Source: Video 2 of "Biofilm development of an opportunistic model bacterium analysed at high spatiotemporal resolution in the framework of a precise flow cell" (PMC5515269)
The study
The authors built a flow cell whose channel widens hyperbolically, so flow slows linearly along its centreline, and filmed bacteria on its glass coverslip by confocal microscopy at four flow rates.

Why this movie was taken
It is one of four whole-channel time-lapses, one per flow rate; this one is 0.5 ml/h per inlet (matched by caption number and frame count). Pseudomonas putida OUS82 expressing GFP constitutively, in M9 medium with cassamino acids, 24 °C. Signal shows bacteria, not matrix. The 36 panels are separate fields, each about 213 µm wide: columns 1 (right, upstream) to 12 (left, downstream), rows a–c across the channel. Flow runs right to left. Panels are probably maximum projections of 14 slices 0.78 µm apart. One frame per 10 min, printed clock 0 h 10 min to 10 h 20 min; in the methods, time zero is the start of static inoculation and flow starts at 30 min. Scale bar 100 µm.

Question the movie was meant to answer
How do the amount and arrangement of bacteria on the surface change over time, and do they differ between positions along the channel?

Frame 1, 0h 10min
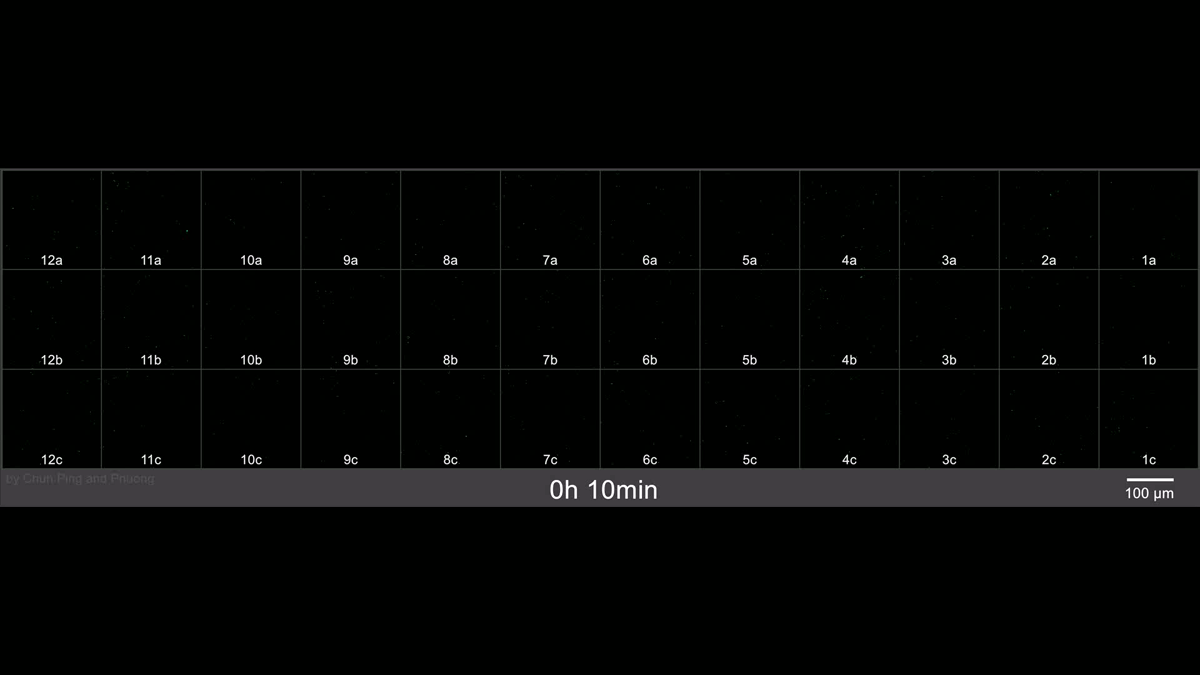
Pseudomonas putida is a flagellated soil rod that alternates between swimming and living on surfaces. From other work, a cell first touches down reversibly, then holds on through the large surface adhesin LapA, which stays on the outer membrane while cyclic-di-GMP is high. When nutrients or oxygen run short, cyclic-di-GMP falls, the protease LapG cuts LapA loose and cells can leave. A biofilm's size is therefore a running balance of arrival, division and departure. Here medium with cassamino acids will feed the cells while flow drags on them and carries away swimmers and daughters. Because the channel widens, upstream cells (column 1) should meet faster flow than downstream ones (column 12), so the movie asks whether position changes that balance.

At 10 min the system is still in static inoculation, so shear has not yet begun to select among cells. Constitutive GFP marks only scattered, mostly single bacteria, separated by many cell lengths of bare glass in fields 2–4, with no microcolonies. Every column looks similarly sparse, without a clear gradient along the channel. Some cells are probably attached and others still swimming within the imaged depth; one frame cannot separate them, and the faintest cells may be missed.

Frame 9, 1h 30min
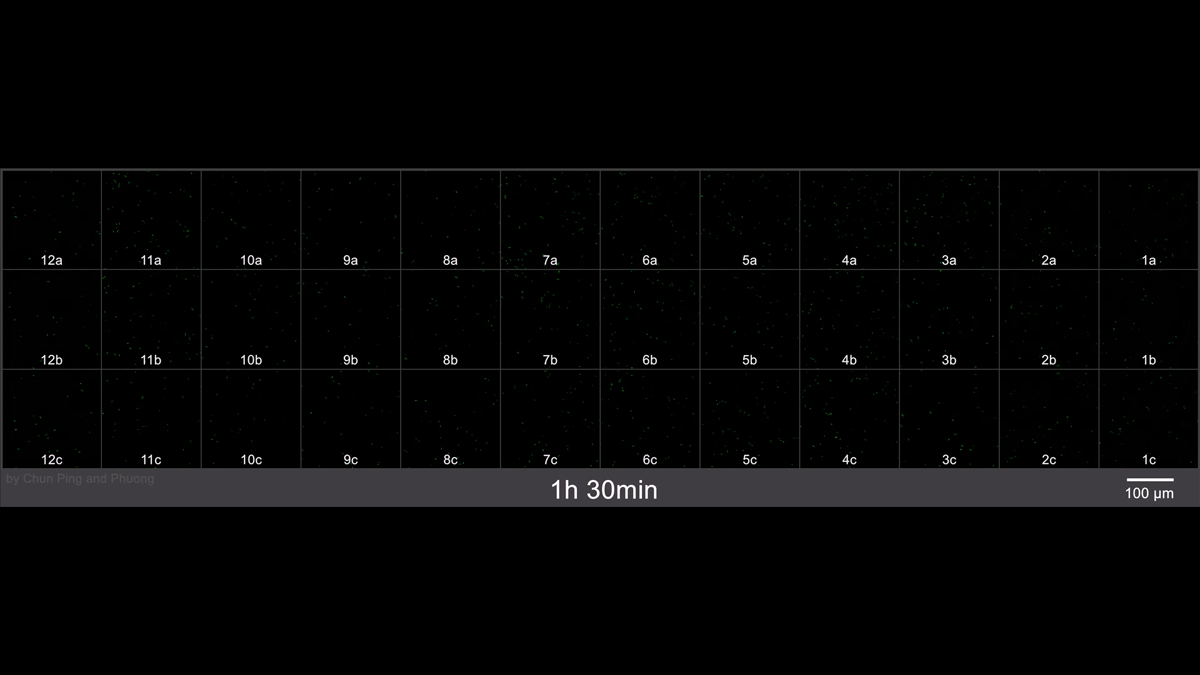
The bacteria are colonising the glass mainly by arrival so far, and many of the settlers withstand the flow. Most of the gain comes early: GFP-marked cells multiply in the fields between 10 and 40 min, too fast for division alone, so swimming and sinking cells probably supplied it while the medium stood still. After flow starts at 30 min, the count in fields 7 and 8 stops climbing and may dip slightly, as expected if inflowing medium removes unattached cells and ends the supply of new ones. Several cells and loose groups, such as the one in 7b, hold their positions through 1 h 30 min, which fits firm attachment, probably through LapA, though the adhesin is not imaged.

Survivors look somewhat brighter, perhaps from growth or closer contact with the glass. Microcolonies have not formed. Seeding is patchy rather than graded along the channel: columns 8, 9, 10 and 12 hold about as few cells as column 1, while columns 4, 6, 7 and 11 hold roughly twice as many, so faster upstream flow need not explain the sparse inlet end.

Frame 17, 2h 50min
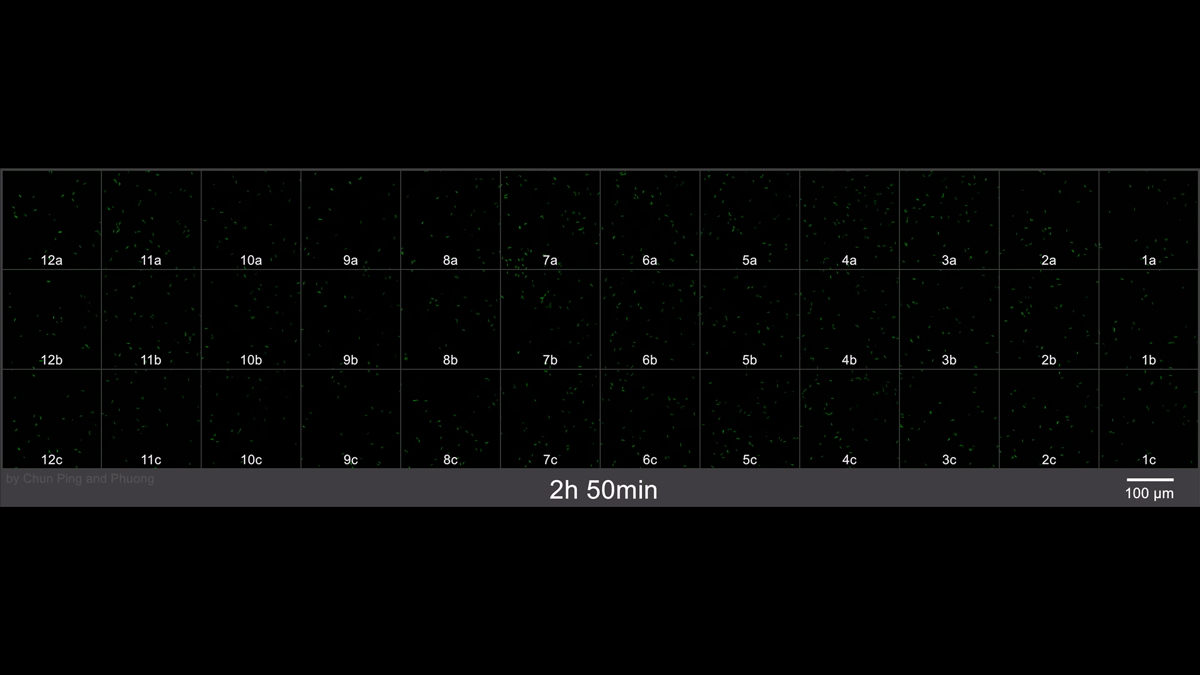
The attached bacteria now appear to be leaving lag and growing in place, with arrival adding little. Around 6b, 6c and 7b, the same cells and loose groups keep their positions while many dots become distinct short rods: their imaged length rises from about 5.3 to 6.6 µm between 1 h 30 min and 2 h 50 min, while their blurred width hardly changes. That fits cells supplied with fresh cassamino acids making protein and lengthening before they divide. In other rod-shaped bacteria, MreB guides insertion of new side wall until an FtsZ ring splits the cell; neither is imaged here. Their number rises by only about a quarter.

The GFP signal is weaker evidence for growth. It jumps by about 60% in every column at 2 h 10 min and then barely changes for 20 min, which fits a detection or focus step better than synchronous synthesis, although it climbs steadily afterwards.

Adhesion is evidently holding against this flow, since no broad loss appears. Cells lengthen and brighten in all columns, so both ends seem to be fed. The sparser columns, 1, 9, 10 and 12, remain those that were thinly seeded, and no compact microcolonies have formed.

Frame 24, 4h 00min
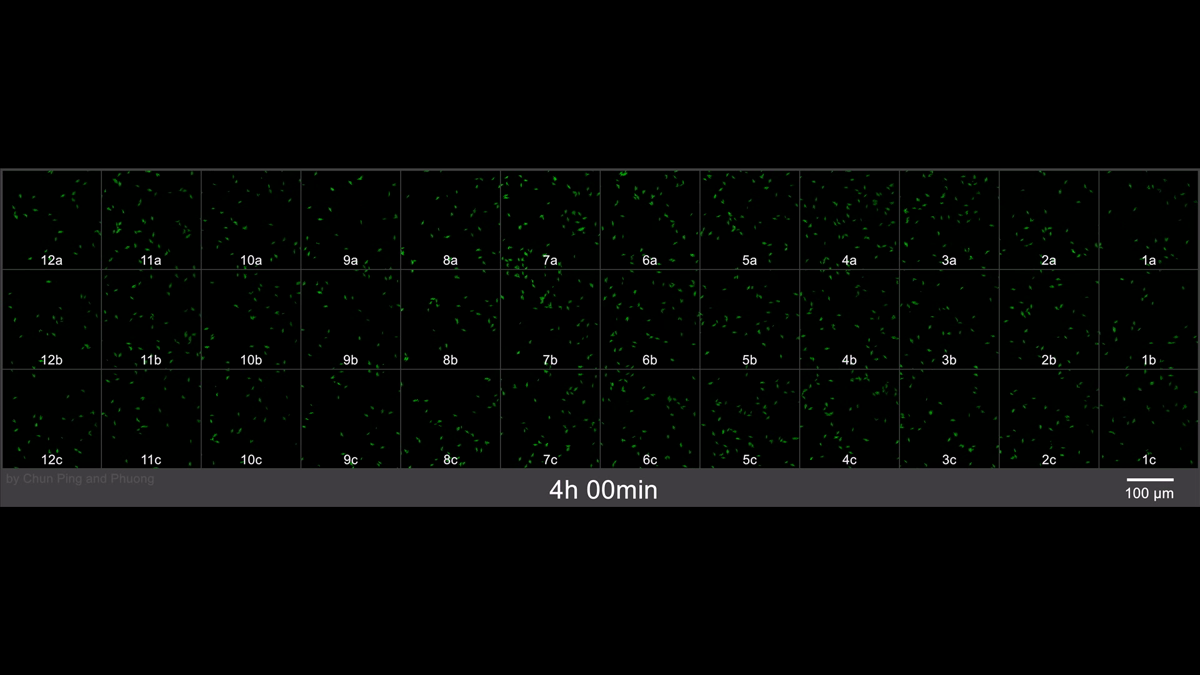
The settled bacteria are still building biomass where they sit, and some are probably starting to divide. Around 7a, 7b and 6b almost every GFP-marked spot keeps its place while its signal strengthens, mostly after 3 h 10 min, and many look longer or thicker. GFP is diluted as a cell grows and shared between daughters at division, so constitutive expression in steady growth would hold brightness roughly level. A rise suggests that protein synthesis is outrunning dilution as cells leave lag, with enough oxygen for GFP to mature, although a field-wide focus or gain change could add to it.

Some spots in 7a and 7b now look paired or thickened, as if daughters lie side by side, but single divisions are not resolved, and image blur hides the width of one rod. Spot number rises by only about 7% since 2 h 50 min. Either few cells have divided, or daughters stay together in one spot, or some are washed away; 10-minute frames cannot separate these.

Upstream and downstream cells brighten alike. The sparse columns lie at both ends and in between (1, 9, 10 and 12), so position still reflects seeding more than growth.

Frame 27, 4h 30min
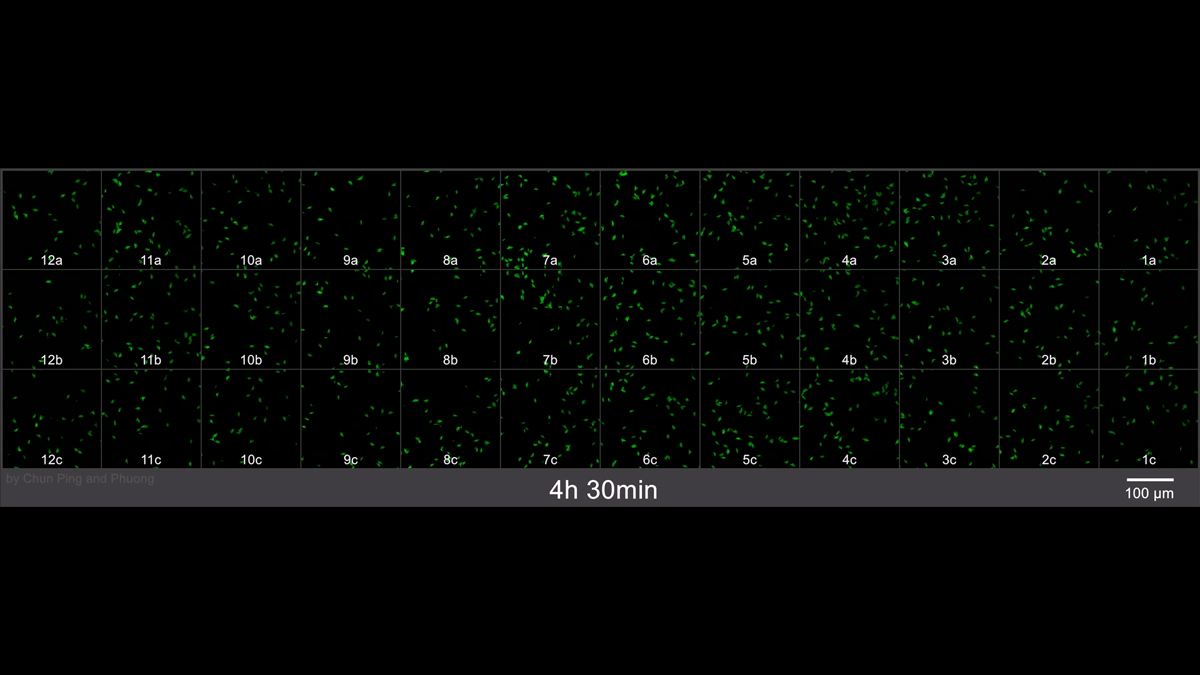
The founders are probably turning into small clonal families, since biomass is being added at occupied sites while the bare glass between them stays almost empty. Around 7a, 7b and 6b nearly every GFP-marked spot keeps its position and becomes brighter and broader, and some in 7b and 6b have bent or lobed outlines. A dividing rod that is held down has little room to separate from its sister, so daughters would lie end to end or slide alongside each other. Retained daughters add signal without adding separate spots, which may explain why spot number hardly rises.

A typical spot now images at about 8 by 5 µm. Lone cells at 1 h 30 min imaged at about 5 by 4 µm, much of that blur, so the footprint has roughly doubled and many spots are probably pairs or small groups.

Part of the brightening is a jump of about a third in every column at 4 h 10 min, perhaps a detection shift, but the footprint keeps growing by about a fifth across the interval. No broad loss appears, so retention still holds against this flow. Growth is seen along the whole channel.

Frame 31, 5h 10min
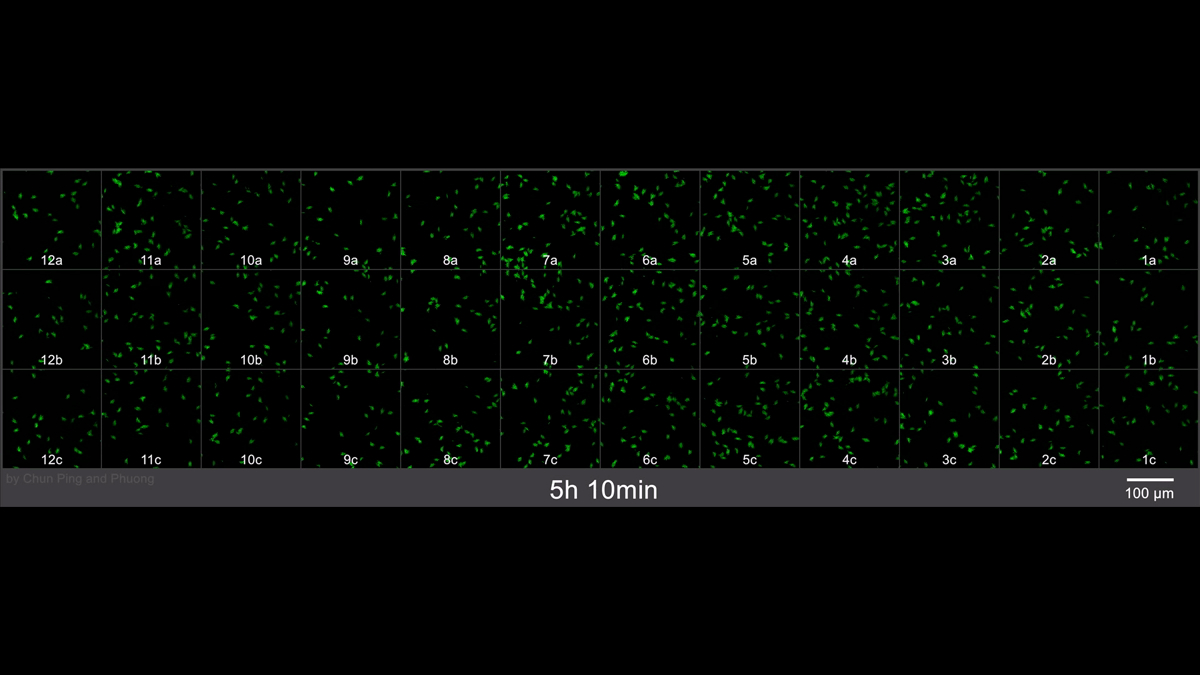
The clonal families are enlarging in place. In 7a, 7b and 6b nearly every GFP-marked group keeps its position and is visibly broader by 5 h 10 min. Across the channel a typical group's footprint grows by more than a quarter in these 40 minutes and the total GFP signal by about 45%, equivalent to one doubling in roughly 75 minutes. Pseudomonads in similar media often need an hour or more to double at this temperature, so this is about half a generation, mostly retained on the glass. Signal also depends on GFP per cell and on detection, so it is only an approximate measure of biomass.

Open glass stays almost empty, so few daughters appear to resettle nearby; any that leave probably go with the flow. The founders' pattern therefore persists, with no wholesale detachment. Upstream, middle and downstream fields grow by nearly the same factor, so neither shear nor supply yet sets them visibly apart.

Growth in signal pauses briefly at 4 h 40 min, when group centres dim by a few per cent at most while footprints keep widening. That fits a small focus change rather than a halt in growth.

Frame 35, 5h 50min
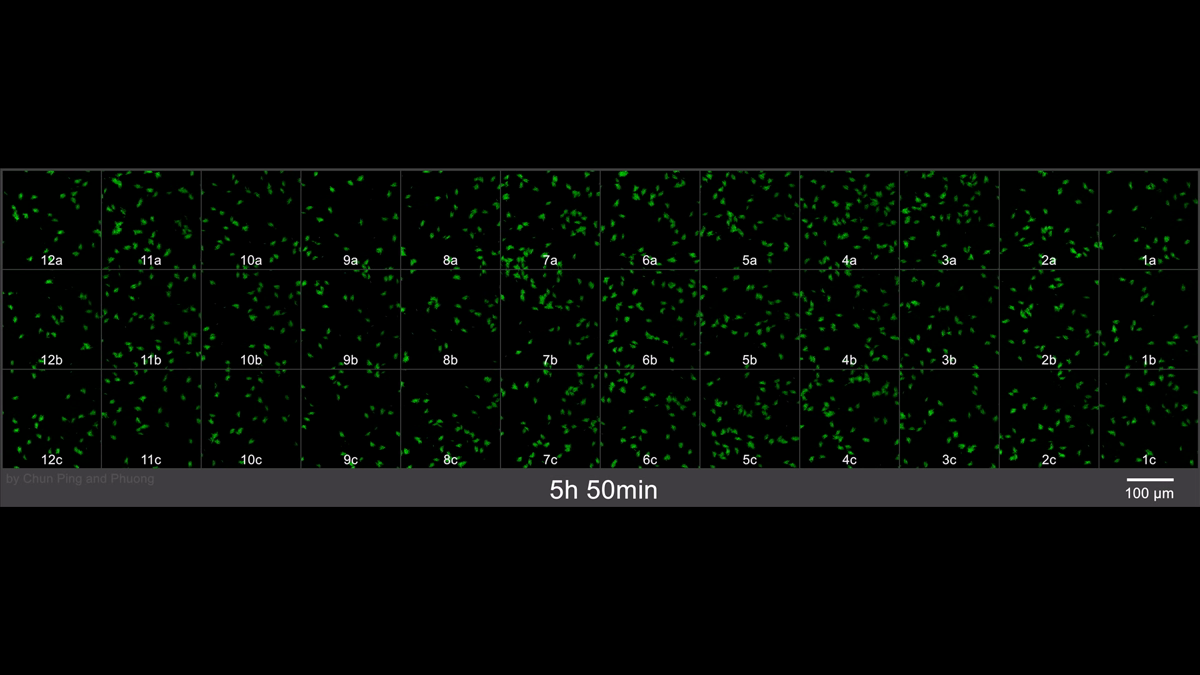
The retained families keep adding daughters along the glass at the same steady pace. In 7a, 7b and 6b nearly every GFP-marked group stays put and is broader by 5 h 50 min. The total signal again rises by about 45% in 40 minutes, close to one doubling in 75 minutes, while a typical footprint grows by over a quarter. In the cluster at the centre of 7b neighbouring groups now almost touch, so some clumps are probably becoming mixtures of several founders' descendants rather than single clones.

Broadening suggests daughters are wedging outward across the surface. In other bacterial colonies, crowding and adhesion eventually tip cells upward, but a projection would hide early stacking. Groups this small are unlikely to exhaust nutrients or oxygen on their own, although all of them together draw on the same stream. No broad loss appears, so release is not yet evident.

Signal pauses again at 5 h 20 min, with group centres dimming by a few per cent at most, then climbs, supporting a slight focus or detection effect. Families broaden both upstream and downstream.

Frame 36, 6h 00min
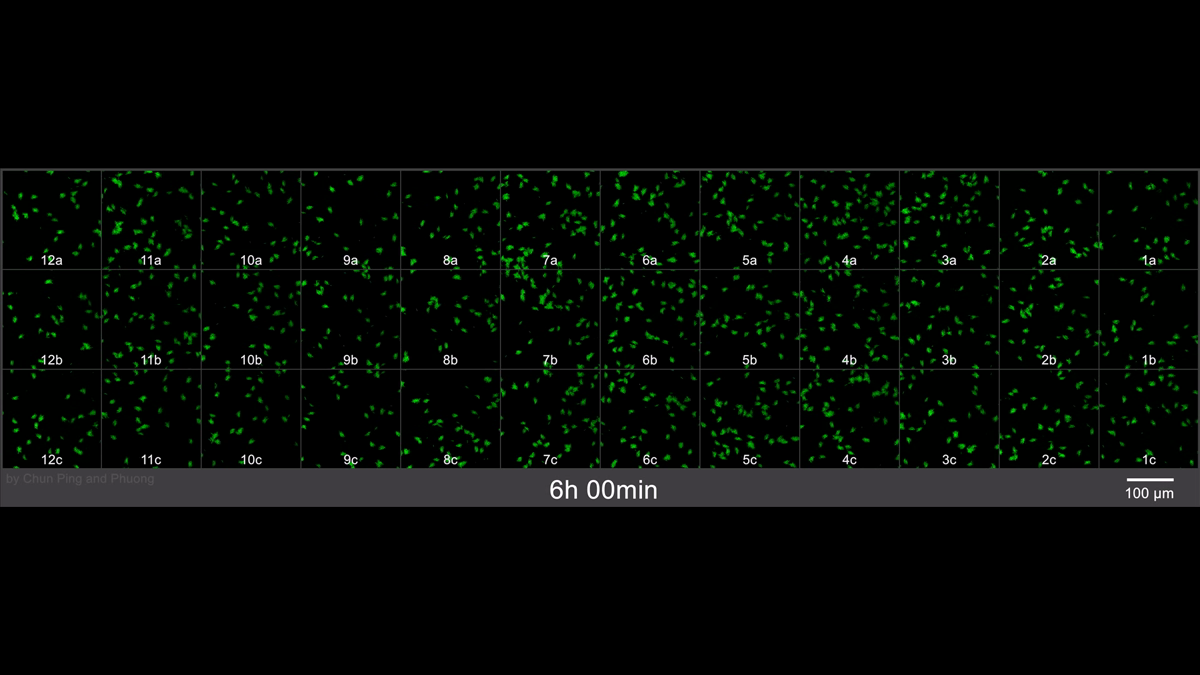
The attached families go on growing, and the gain can now be measured within ten minutes. Between 5 h 50 min and 6 h the total GFP signal rises by about 19% and the covered area by about 13%, in upstream, middle and downstream fields alike. Almost every group in 7a, 7b, 6a and 6b keeps its position and is slightly broader, including the cluster at the centre of 7b and the elongated group in 6b. A population doubling once an hour would add about 12% in ten minutes, so the area gain fits continued division. The extra brightness could be thicker groups, more GFP per cell or a small detection shift.

No group is lost, so adhesion is still resisting this flow and most new cells are kept.

The patch where 7a meets 7b shows some of the same groups twice, in a strip along the bottom of one panel and the top of the next, so these fields overlap slightly. Groups facing each other across that border are therefore not evidence of merging families, whereas the near-contact in central 7b lies inside one field and still stands.

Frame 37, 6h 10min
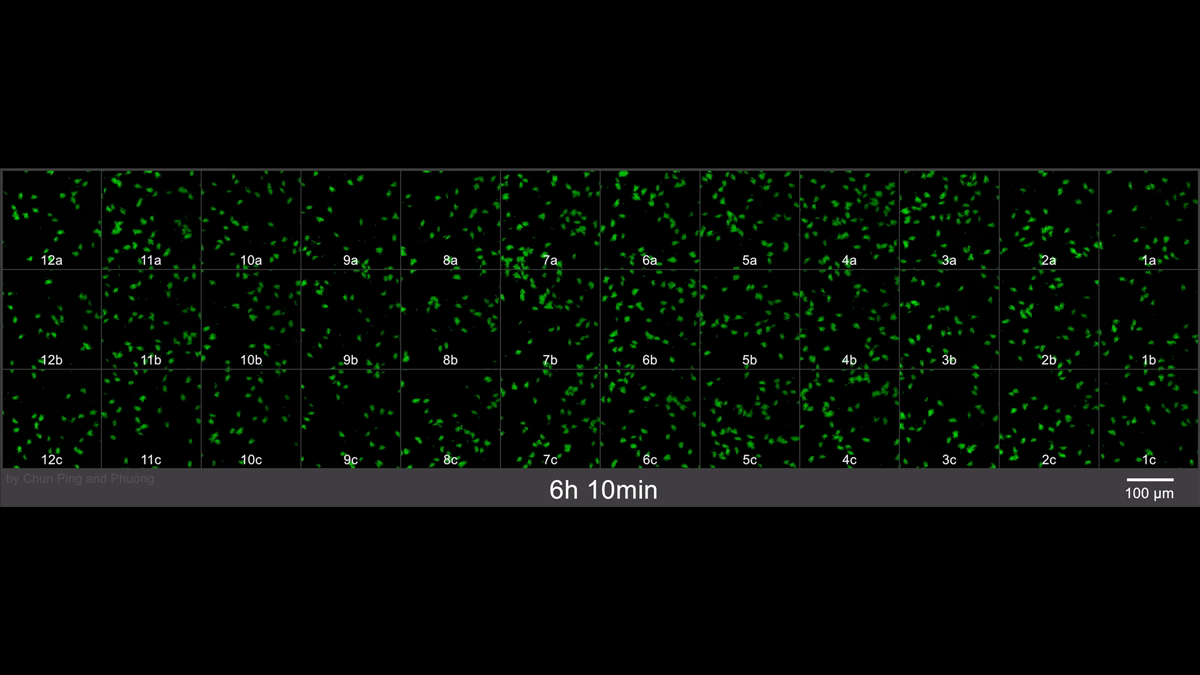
The families of attached bacteria are still expanding, and adhesion and cohesion hold them against this flow. In 4a, 4b, 3a and 3b nearly every GFP-marked group keeps its place and lobed outline, and none is lost, while across the channel the signal rises by another 17% and the covered area by about 13% in ten minutes. Two successive gains of this size along the whole channel are more than frame-to-frame flicker and fit biomass doubling in about an hour or a little less. A few faint specks lie on the glass in the upper half of 4b, some at the same site as ten minutes earlier; they may be single cells held to the surface.

Many groups now span roughly 10–15 µm, enough for perhaps a dozen or more rods even allowing for blur. If each came from one founder, that would take about four divisions, so these are now small microcolonies.

The bottom of 4b and top of 4c also repeat some groups, supporting overlapping fields; counts summed across panels would be inflated. Growth is alike at both ends of the channel.

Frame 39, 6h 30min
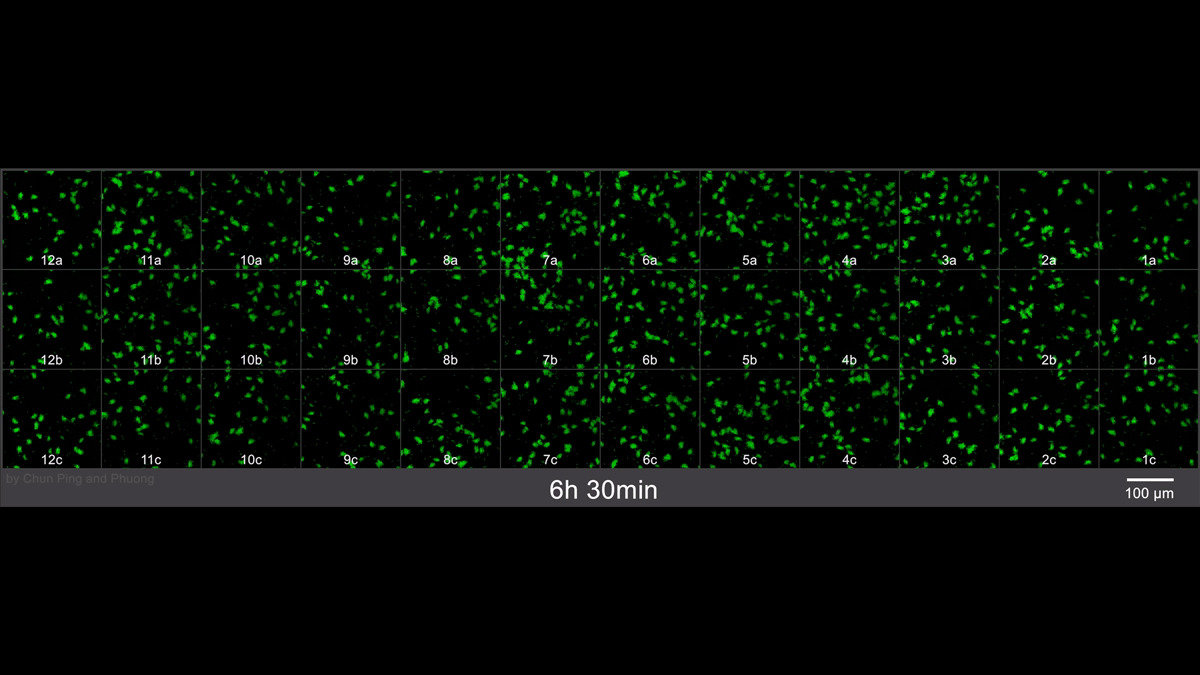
Single GFP-marked bacteria are now settling on the bare glass between the microcolonies, while the microcolonies keep growing. The specks are few at 6 h 10 min, about two in a square of 100 by 100 µm, begin to increase at 6 h 20 min and reach about twelve by 6 h 30 min. They appear in every column, including the inlet end, with no clear downstream excess. Of those seen at 6 h 20 min, about two-thirds are at the same site ten minutes later, far more than chance, so most are held to the surface rather than swimming or drifting past.

Dozens of new cells per field cannot come from division of the few present before, so they have probably left the edges of microcolonies and re-attached nearby, or arrived with the inflow. In other work on P. putida IsoF, cells induced by quorum sensing left microcolonies of about twenty cells and either washed away or re-attached to the glass between them (PMC4309448); nothing here reports that signal.

Nearly every microcolony keeps its position and outline and the total signal rises by more than a quarter, so this shedding costs the families little and need not involve starvation or LapG.

